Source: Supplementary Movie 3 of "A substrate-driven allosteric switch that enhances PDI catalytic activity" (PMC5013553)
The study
The authors study bepristats, compounds that bind the b′ domain of PDI, a thiol isomerase involved in thrombosis. They test them on purified enzymes, on human platelets and in living mice, where a laser injures the wall of a small artery in the cremaster muscle.

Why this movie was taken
It is the bepristat 2a example (15 mg/kg, infused before injury); other movies show injury without compound and with bepristat 1a. Mice are 8-week-old C57BL/6J males pretreated with the P450 inhibitor 1-aminobenzotriazole. Intravital video microscopy: brightfield (grey) shows the muscle and an arteriole (30–50 µm diameter according to the methods). Platelets are labelled with an anti-GPIbβ antibody conjugated to DyLight 649; their display colour in the movie is not stated. Single panel. The methods give about 30 time points before the injury and about 170–180 s after it; no clock or scale bar is seen in the frames supplied, and playback speed is not stated.

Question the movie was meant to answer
After laser injury in a mouse given bepristat 2a, do platelets accumulate at the vessel wall, and if so where, when and how much?

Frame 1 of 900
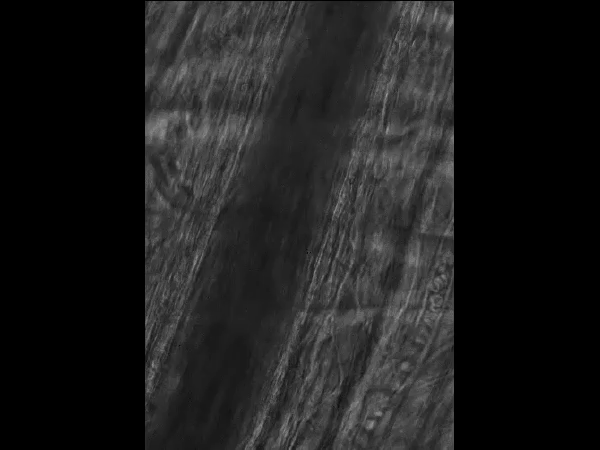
A cremaster arteriole carries blood between walls of endothelium wrapped in smooth muscle, with striated muscle and connective tissue around it. Packed red cells absorb the transmitted light, so the lumen appears as a dark band, and faint streaks along its axis fit cells blurred by fast flow, although one frame cannot prove movement. In healthy vessels, endothelial nitric oxide and prostacyclin keep passing platelets quiescent. In other work with this model, laser injury activates the endothelium, which releases PDI and supports thrombin generation; platelets then adhere, secrete more PDI and bind one another through integrins such as αIIbβ3. PDI is thought to support these steps by acting on thiols and disulfides in surface proteins. Bepristat 2a occupies the b′ domain, a substrate-binding site away from the catalytic cysteines, so the experiment asks whether platelets can still build a thrombus when that site is blocked.

For now the vessel appears uninjured: both wall margins run unbroken, and no anti-GPIbβ signal marks a platelet deposit on either one. Single circulating platelets, which also carry GPIbβ, could pass too fast or too dim to register. This is probably the pre-injury baseline, and it says nothing yet about the drug.

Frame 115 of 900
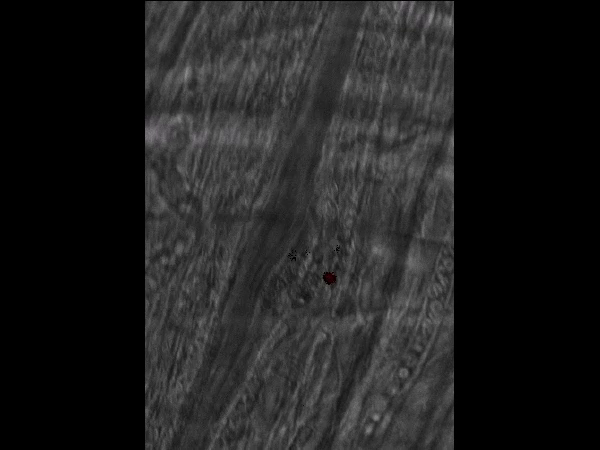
The arteriole has been injured, and its platelets build one sizeable deposit on the wound and then lose it whole. The laser breached or badly disrupted one wall, leaving a ragged bulge of damaged endothelium and muscle; a round body at its luminal edge, probably a heat-generated gas bubble, soon vanished. The vessel then narrowed quickly along its visible length, to about a quarter of its original width toward one end and a little under half elsewhere. Smooth-muscle contraction probably explains this, driven by injury signals or lost nitric oxide.

Anti-GPIbβ signal first persists at the outer side of the damage, beyond the original lumen. It climbs to a plateau over roughly 30 frames, which fits platelets trapped in torn wall or leaking out better than the instant glow of burned tissue, although focus sharpened over the same frames and autofluorescence stays possible. A second cluster then grew steadily at one end of the lumen-facing edge until it covered about three times the outer deposit's area, with a loose tail trailing along the wall, probably downstream. Between frames 103 and 105 cluster and tail vanished together while the outer deposit and wall detail stayed the same, so the mass very probably detached into flow. Platelets can therefore gather quickly with bepristat 2a present, but they did not hold. Weak cohesion, poor anchoring to the damaged wall or altered shear in the narrowed vessel would each fit; this movie alone cannot assign the loss to the drug.

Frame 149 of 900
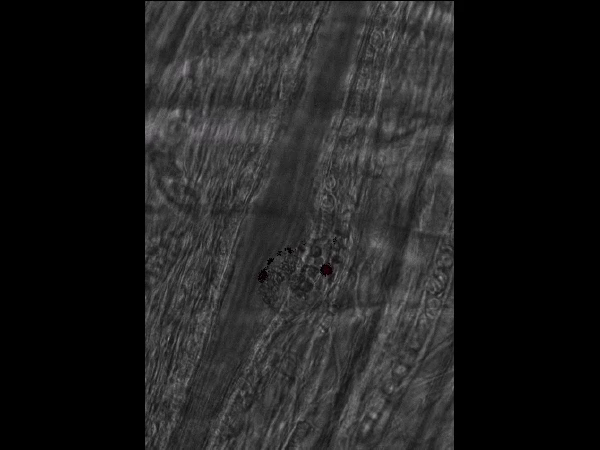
Platelets are still being captured at the injury, but they build a thin, shifting rim rather than a growing thrombus. Anti-GPIbβ specks first gather into a small cluster on the shoulder of the damage, at the end opposite the mass that was lost. That cluster then stretches toward the most projecting part of the bulge, where a second cluster appears, and now a broken chain of small deposits curves around the damaged edge, largest where it projects into the blood. The chain extends in the direction the lost mass had trailed, so platelets may be rolling or being dragged downstream along the surface; fresh attachment is also possible, and these frames cannot separate the two. Either way, adhesion works while stable platelet-platelet cohesion appears weak, as PDI blockade would predict but not prove.

The granular bulge itself is probably disrupted wall and trapped cells, although platelets with signal below the display threshold could contribute. The outer deposit stays put and dims slightly, so it shows no sign of recruiting more platelets. The blood column keeps about the same width, so the constriction is holding; it seemed different only because the tissue was briefly out of focus at the start.

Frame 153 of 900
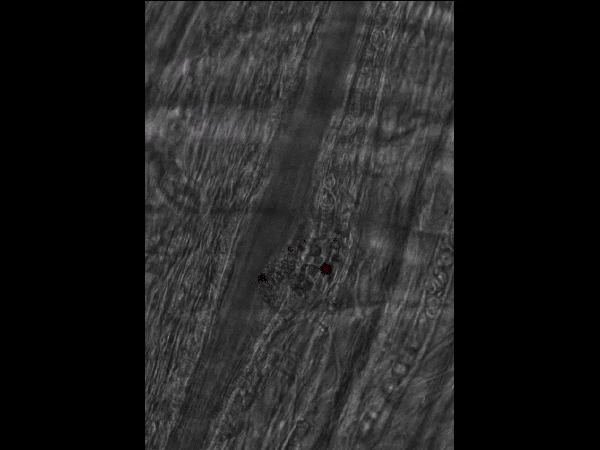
The injury is losing its most weakly held platelets, so the thin rim breaks up instead of filling in to form a thrombus. The small anti-GPIbβ deposits linking the tip of the bulge to its shoulder disappear almost at once. A smaller, looser cluster stays at the tip, with a few specks near the shoulder, and no new deposit replaces what was lost. The bulge's blood-facing edge also looks flatter there, so some loosely attached material may have gone with the platelets.

Shear probably pulled these platelets off before integrin-fibrinogen bridges could secure them, which would fit impaired PDI-dependent activation. Faint deposits could instead have slipped below the display threshold as the tissue shifted slightly, although the wall detail stays about as sharp. The deposit outside the lumen persists, as expected for platelets shielded from flow, but also for autofluorescent damaged tissue. The blood column shows no clear further change in width.

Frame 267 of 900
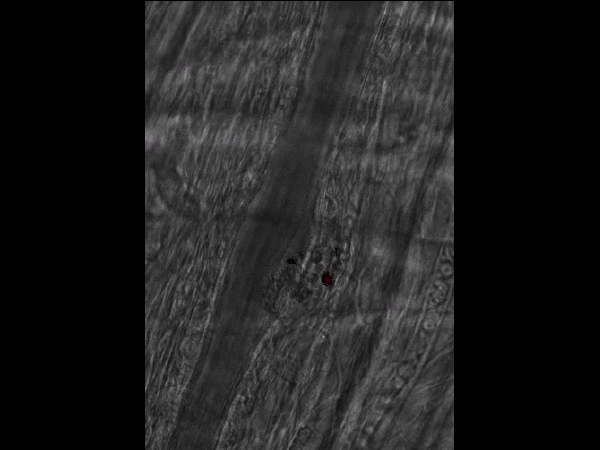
The damaged wall still captures platelets, but it keeps only a few and does not build a growing thrombus. The cluster at the tip of the bulge is lost early and not replaced, leaving that most exposed surface without visible anti-GPIbβ signal. Near the shoulder, specks gather into a small cluster, thin out, then form a compact cluster again at about the same place. This suggests a lasting adhesive site, perhaps exposed matrix or activated endothelium, where platelets attach and leave before recruiting others. That would fit poor integrin-mediated cohesion under PDI blockade, although signal hovering around the display threshold could look similar.

The deposit outside the lumen stays much the same size, consistent with trapped platelets sheltered from flow or autofluorescent tissue. Away from the injury, the blood column widens, most clearly toward one end of the vessel, so smooth muscle is probably relaxing; changing focus along the wall may exaggerate this. The bulge still projects inward, and no visible platelet mass blocks the lumen.

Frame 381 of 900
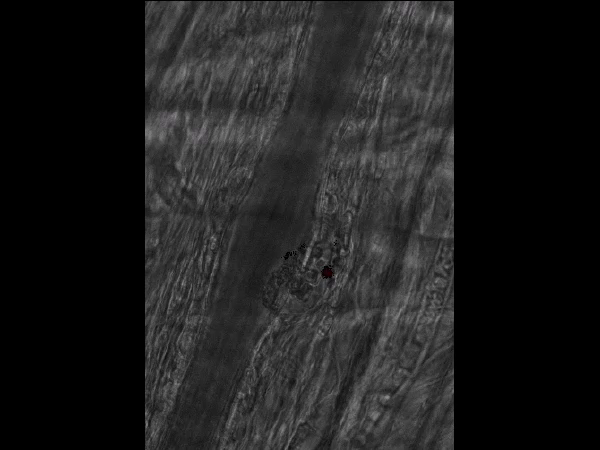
Platelets keep binding at the bulge's shoulder but still do not consolidate there. The anti-GPIbβ cluster thins to specks, rebuilds, reaches a first peak with stronger signal in its core and shrinks. It then brightens abruptly, briefly outshining the outer deposit, as if several platelets arrived together, perhaps as a small aggregate from upstream. Within a few frames this patch elongates and slides toward the bulge's tip, specks reach the tip for a moment, and then the patch breaks into scattered specks on the shoulder again. These peaks exceed the earlier shoulder clusters, so more platelets are gathering briefly, yet there is no net growth. Repeated return to one place strengthens the case for a lasting adhesive site, while the sliding suggests that flow drags platelets along the damaged surface before integrin bonds and fibrin can secure them. Impaired cohesion under PDI blockade would fit. The outer deposit persists without expanding, so a general focus change does not explain the burst.

The arteriole dilates further, most clearly as the wall opposite the injury moves outward while the bulge stays in place. Smooth muscle is probably recovering from the injury-induced constriction, and the wider lumen leaves the bulge obstructing a smaller share of it.

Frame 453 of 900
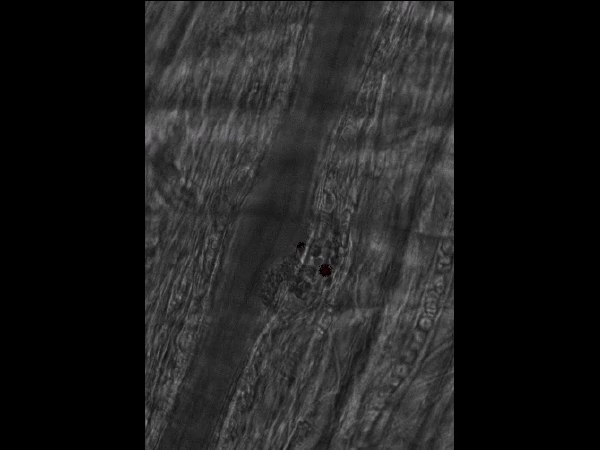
The injury surface keeps exchanging platelets, and the retained ones now sit closer to the intact wall. The shoulder's scattered anti-GPIbβ specks first gather into a compact patch, then spread in a sparse chain toward the bulge's tip, reaching it only briefly. The chain clears, leaving a small cluster where the bulge meets the wall, at the end from which platelets have tended to move along the surface, so probably its upstream side. That cluster flickers and then firms up with a stronger core. Late in the interval another small cluster shows on the bulge's far side for a moment and is gone, probably platelets tethering and letting go. Platelets in the corner may be sheltered from shear, or be held by activated endothelium beside the wound. Net accumulation is still absent, as expected if weak integrin bonding limits cohesion. The outer deposit persists with little change, and the arteriole keeps about the same width.

In a narrow neighbouring vessel, probably a capillary or small venule, stacked and single-file cells become individually distinct, and the same row barely advances. They are probably red cells in nearly stalled flow; without anti-GPIbβ signal, nothing suggests a platelet plug there. Local pressure or upstream tone could slow them, with no clear link to the drug.

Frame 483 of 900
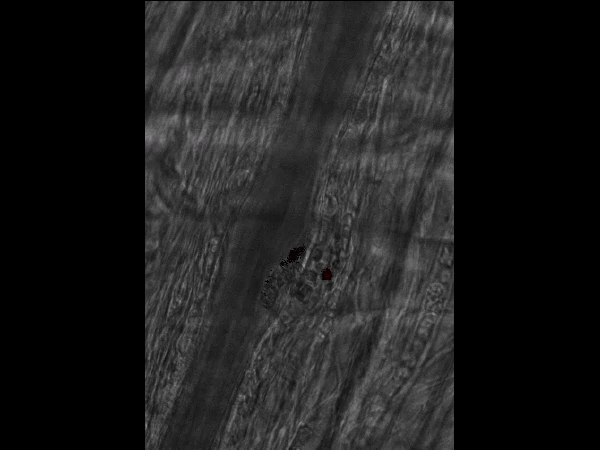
Platelets are accumulating again where the bulge meets the intact wall, so the injury remains adhesive and this corner is now its most productive site. The anti-GPIbβ cluster there first stays small, then grows steadily into an elongated patch reaching along the shoulder. Its signal remains weaker than in the outer deposit, which suggests a thin or loose layer. Slower flow in the corner may give platelets time to attach, and early arrivals may be recruiting others, so cohesion is probably reduced rather than absent. Whether this growth lasts will be the better test of the drug's effect.

The exposed tip behaves differently: a compact cluster appears there and is almost immediately lost, then sparse specks return along the edge. Higher shear probably strips platelets from it. The outer deposit and arteriole width show little lasting change.

In the narrow neighbouring vessel, the cells now rearrange, so they are no longer stalled. A larger, textured body among them could be a leukocyte or overlapping red cells, and it carries no anti-GPIbβ signal.

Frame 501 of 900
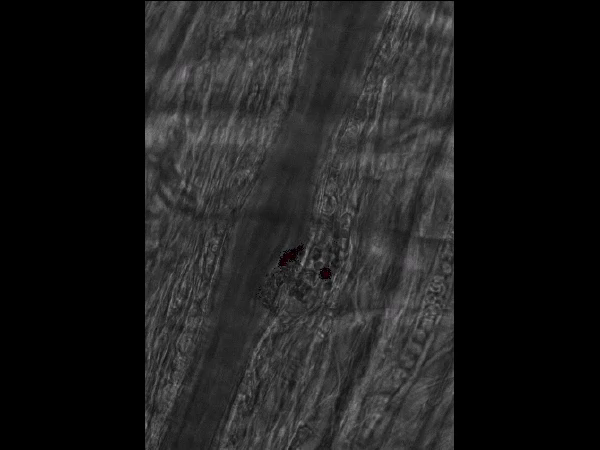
The corner deposit now thickens as well as spreads, so platelets there are being held by other platelets for a while, not only by the wall. Its anti-GPIbβ core strengthens quickly to match or exceed the outer deposit, so it is no longer the thin layer inferred earlier. The deposit then holds near its peak before thinning and dimming, though it remains denser than at the start. Some platelet-platelet cohesion therefore persists with bepristat 2a present, probably through residual integrin-fibrinogen bonds. The late loss suggests that detachment again outpaces capture, although loosening or a slight focus change could also dim the core.

At the exposed tip, another small cluster forms and is lost almost immediately, which supports the view that shear limits retention there. The outer deposit and arteriole width barely change. Cells in the narrow neighbouring vessel again shift and stack, consistent with slow flow, and carry no anti-GPIbβ signal.

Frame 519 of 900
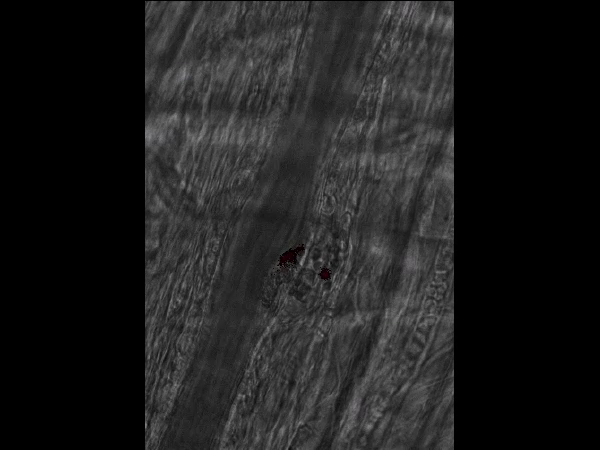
The corner deposit survives and regains some platelets, so the thinning seen just before was not the start of its complete loss. Its anti-GPIbβ patch strengthens quickly, dims and loosens partway through, then ends broader and more rounded, with a dense core and a ragged fringe toward the shoulder. Platelets at the core therefore hold together better than those at the edge, probably through residual integrin bonds and shelter from flow, while the fringe still exchanges platelets. The growth is modest, and small focus changes could account for some of the dimming and recovery.

The exposed tip loses its sparse specks, so the wound retains platelets mainly near the intact wall. This uneven retention fits a shear effect and means the drug cannot be the whole explanation. The outer deposit and arteriole width stay nearly unchanged. Cells in the narrow neighbouring vessel restack again, consistent with slow flow.

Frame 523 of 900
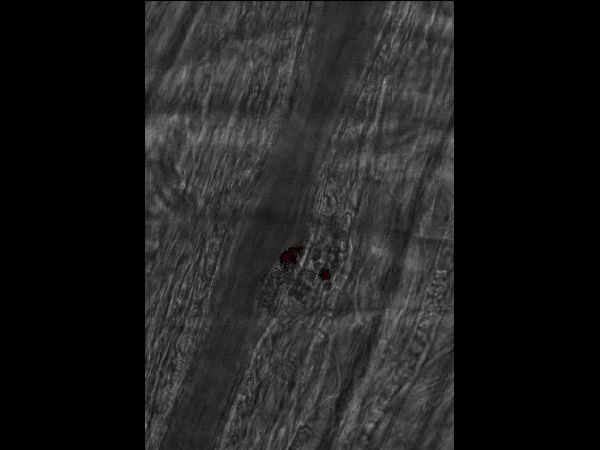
The corner deposit strengthens its core while its edge rearranges, so for now platelets in the centre are held more firmly than those exposed to flow. The anti-GPIbβ patch first looks more drawn out along the shoulder, then ends as a compact, dense core with a thin tail to the intact wall and a sparser fringe. A few specks reappear along the bulge toward its tip. They could be platelets shed from the fringe or newly caught from the blood, and the frames cannot tell which. They are faint enough that threshold flicker is also possible.

The patch covers only slightly more area, but its summed signal rises by about a third while the outer deposit does not brighten. A general focus change is therefore an unlikely cause, and platelets may be adding or packing at the core, although swings of this size also occur from moment to moment. This is compatible with residual integrin bonds in the core and weak attachment outside it. It neither strengthens nor weakens the case for PDI blockade. The outer deposit and arteriole width show no clear change.

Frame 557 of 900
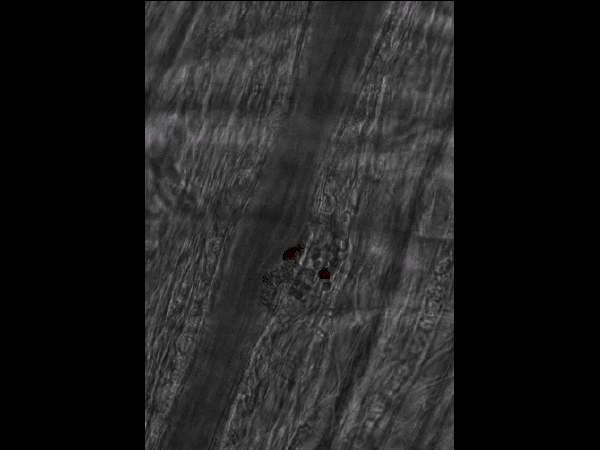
The corner deposit gains platelets and then sheds more than it gained, so its residual cohesion still does not secure lasting growth. Its anti-GPIbβ patch swells slightly, dips, then broadens along the shoulder with a stronger core before shrinking quickly to a smaller, dimmer and looser patch. The remaining signal lies close to the intact wall, while the part reaching toward the bulge and blood is mostly lost. Shear probably strips outer platelets whose integrin-fibrinogen bonds have not matured, and the wall-side ones stay sheltered or bound directly to the adhesive surface.

The core dims too, so the earlier view that it is firmly held was too strong. The outer deposit keeps its strength, which argues against a general loss of focus, although a local tilt remains possible. Repeated capture followed by loss fits weakened cohesion under PDI blockade, but does not prove it. Only a few specks remain near the exposed tip, and arteriole width is steady.

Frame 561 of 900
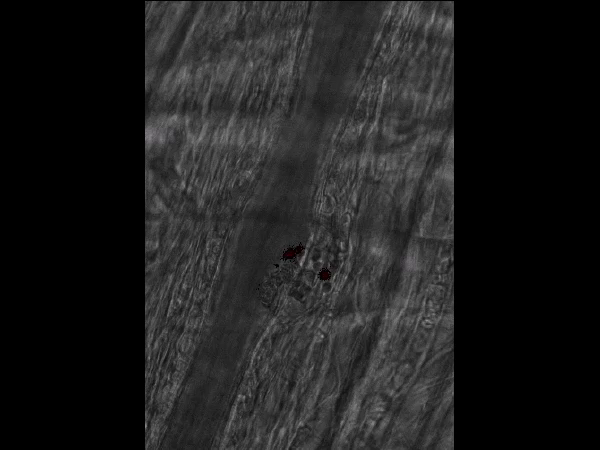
The corner deposit neither recovers nor sheds much further, so for now the wall-side remnant left after the recent loss is holding against flow. Its anti-GPIbβ patch stays about the same size, pulls out slightly toward the intact wall, and regains a somewhat stronger core. The outer deposit strengthens a little too while the surrounding muscle shifts slightly, so a small focus change could explain the brighter core without new platelets.

On the bulge, the few specks near the exposed tip thin out, and a small one appears on the shoulder between the tip and the corner. A platelet or two may have attached there briefly, but the signal is close to the display threshold and cannot be traced to either neighbouring site. The pause is too brief to show that platelet bonds have matured, so it leaves the question of drug-weakened cohesion open. Arteriole width is unchanged.

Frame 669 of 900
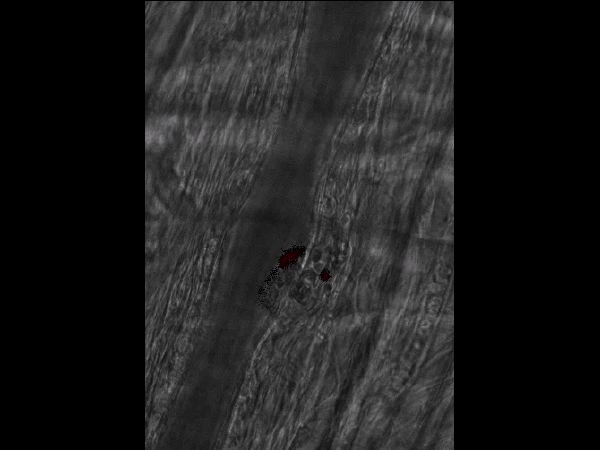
The corner deposit sheds most of its remaining platelets and then rebuilds beyond its starting size, so the wound is still adhesive. The remnant that seemed to hold in the last note was therefore only pausing: its anti-GPIbβ patch quickly drops to a few specks near the intact wall, while a small, short-lived cluster forms at the exposed tip. The corner stays small for about 50 frames, then regrows, slowly at first and faster later, into a broad patch with a dense core, its strongest signal so far. It has already begun to fall from that peak by the end. Sparse specks now run from it along the bulge to the tip, so platelets are again held, thinly, on the more exposed surface, some of them perhaps fed from the corner.

The few platelets left on the wall probably seed the regrowth, with residual integrin-fibrinogen bonds joining newcomers. Bepristat 2a, if acting here, has not abolished this cohesion.

The outer deposit dims only modestly, without a lasting step, while the corner's signal grows more than tenfold from its low point. A change of focal plane therefore cannot account for the corner's gain. Arteriole width shows no clear change.

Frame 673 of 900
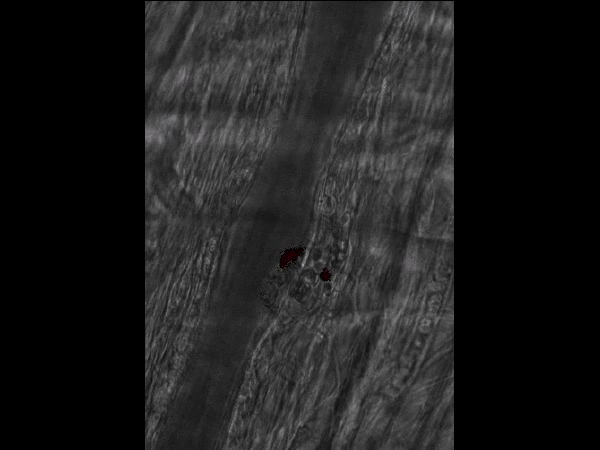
The wound sheds the thin layer of platelets on its exposed bulge but keeps the rebuilt deposit in the corner, so the two sites again differ in how well they hold platelets. The sparse anti-GPIbβ chain running to the tip first shrinks to one small group of specks and then almost vanishes. Those platelets were probably held by only a few bonds and pulled away by shear, although signal this faint could also drop below the display threshold as the tissue shifts slightly.

The corner deposit keeps a dense core and its link to the intact wall, losing only a little of its fringe toward the bulge. Platelets there are probably supported by neighbours and slower flow. The interval is too short to show that the regrowth is stable, and shedding from the bulge cannot be assigned to bepristat 2a. The outer deposit and arteriole width barely change, while cells in the narrow neighbouring vessel shift again, consistent with slow flow.

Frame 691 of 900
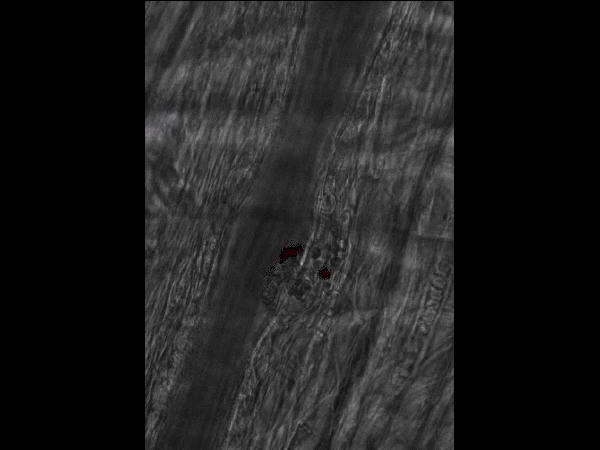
The rebuilt corner deposit is losing platelets from its bulge-facing side, so its regrowth has not yet become stable. Its anti-GPIbβ patch first thins and trails along the shoulder, tightens briefly, then ends smaller, with its remaining core close to the intact wall. This repeats the earlier pattern of loss from the exposed side, as expected if shear breaks immature integrin bonds there while wall contact or slower flow protects the rest.

Midway, a chain of specks spreads along the bulge to its tip, then retreats to the shoulder. Some could be platelets shed from the corner and briefly caught on the damaged surface; fresh capture or signal near the display threshold is equally possible. The outer deposit ends at a similar strength, which argues against a general focus loss. Weak cohesion under PDI blockade remains compatible but unproven. Arteriole width is steady, and cells in the narrow neighbouring vessel restack into a tighter row without anti-GPIbβ signal.

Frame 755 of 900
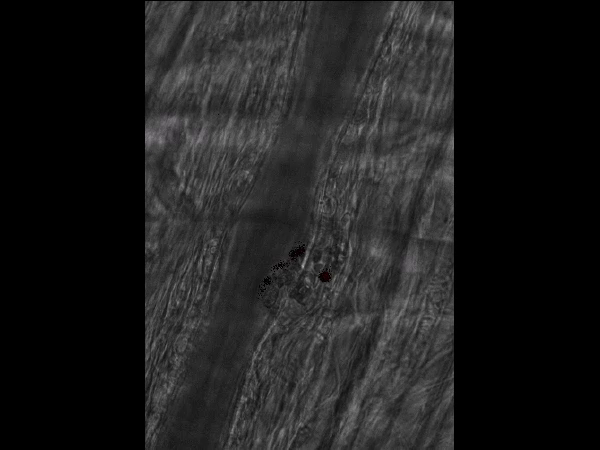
The corner deposit gains platelets briefly, then loses most of them, so its earlier rebuilding did not produce a lasting thrombus. Its anti-GPIbβ patch first enlarges with a stronger core, then shrinks toward the intact wall. It recovers a little core signal before fading to dim specks, and ends as a loose, weak cluster with roughly a third of its starting signal. The decline is stepwise: one sharp drop comes while wall detail is clear, a brief blur that follows changes the deposit hardly at all, and the loss then continues. The outer deposit keeps nearly the same strength throughout, so real detachment is the likely cause. Shear probably outlasts integrin bonds that have not matured, even in this sheltered corner.

The bulge is still adhesive: a small cluster forms at its tip and disappears, and a sparse chain later links corner to tip. These may be shed platelets caught again or new arrivals. Late in the recording, capture continues without net growth, which fits weakened cohesion under PDI blockade, although this movie alone cannot test that. Arteriole width is steady. Cells in the narrow neighbouring vessel become less distinct, from faster flow or a focus change.

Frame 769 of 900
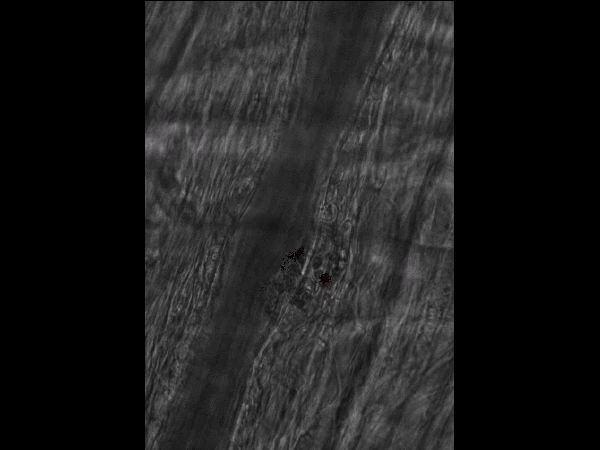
The wound ends this interval with fewer visible platelets on both blood-facing sites, after a brief gain that did not last. The corner's anti-GPIbβ patch first broadens along the shoulder, contracts, regains some core signal, then drops quickly to sparse specks without a strong core. On the bulge, the chain to the tip breaks into scattered specks, regroups weakly at the tip, and finally almost disappears. Platelets there were probably held by few or immature bonds, so shear could remove them faster than new ones attached.

This last drop needs more caution than earlier ones: the outer deposit, normally the steadiest, also becomes ragged and dimmer as the tissue shifts, so a focus change probably exaggerates the loss. The thinning of the bulge chain starts earlier, while the outer deposit is still strong, and is therefore better evidence of detachment. Failure to consolidate remains compatible with PDI blockade, without proving it. Arteriole width is unchanged, and the lumen stays open.

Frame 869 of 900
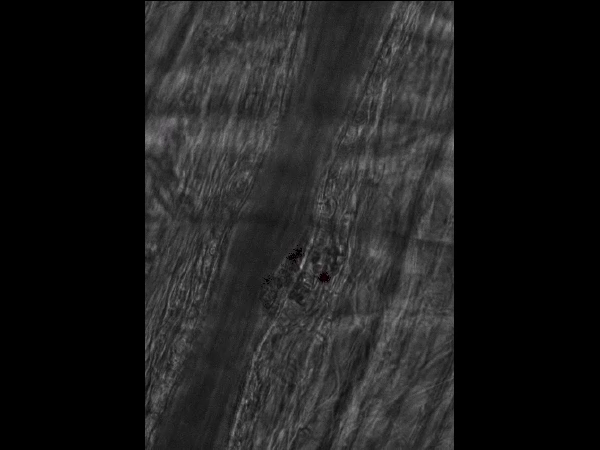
Near the end of the recording, the wound is still catching platelets but still does not build on them. The corner's anti-GPIbβ signal regains a compact core early, though it stays well below its strength before the last drop. It then loosens and shrinks, and ends as a modest two-part patch along the wall. The outer deposit does not return to its earlier brightness and dims slowly, so a lasting tilt in focus or fading of the dye may contribute to the lower signal at both sites. The corner falls further than the outer deposit, so detachment probably adds to its decline.

The exposed tip follows a different course: specks collect there, thin out, then gather late into a distinct cluster while the corner is small, and most of it is soon gone. Platelets shed from the corner may have been caught again at the tip, or new ones may have attached from the blood; no individual platelet can be followed between the sites. The wound surface therefore remains adhesive, and the failure lies in retention, probably because shear breaks immature integrin bonds. This fits PDI blockade without proving it. Arteriole width is steady, and the lumen remains open.

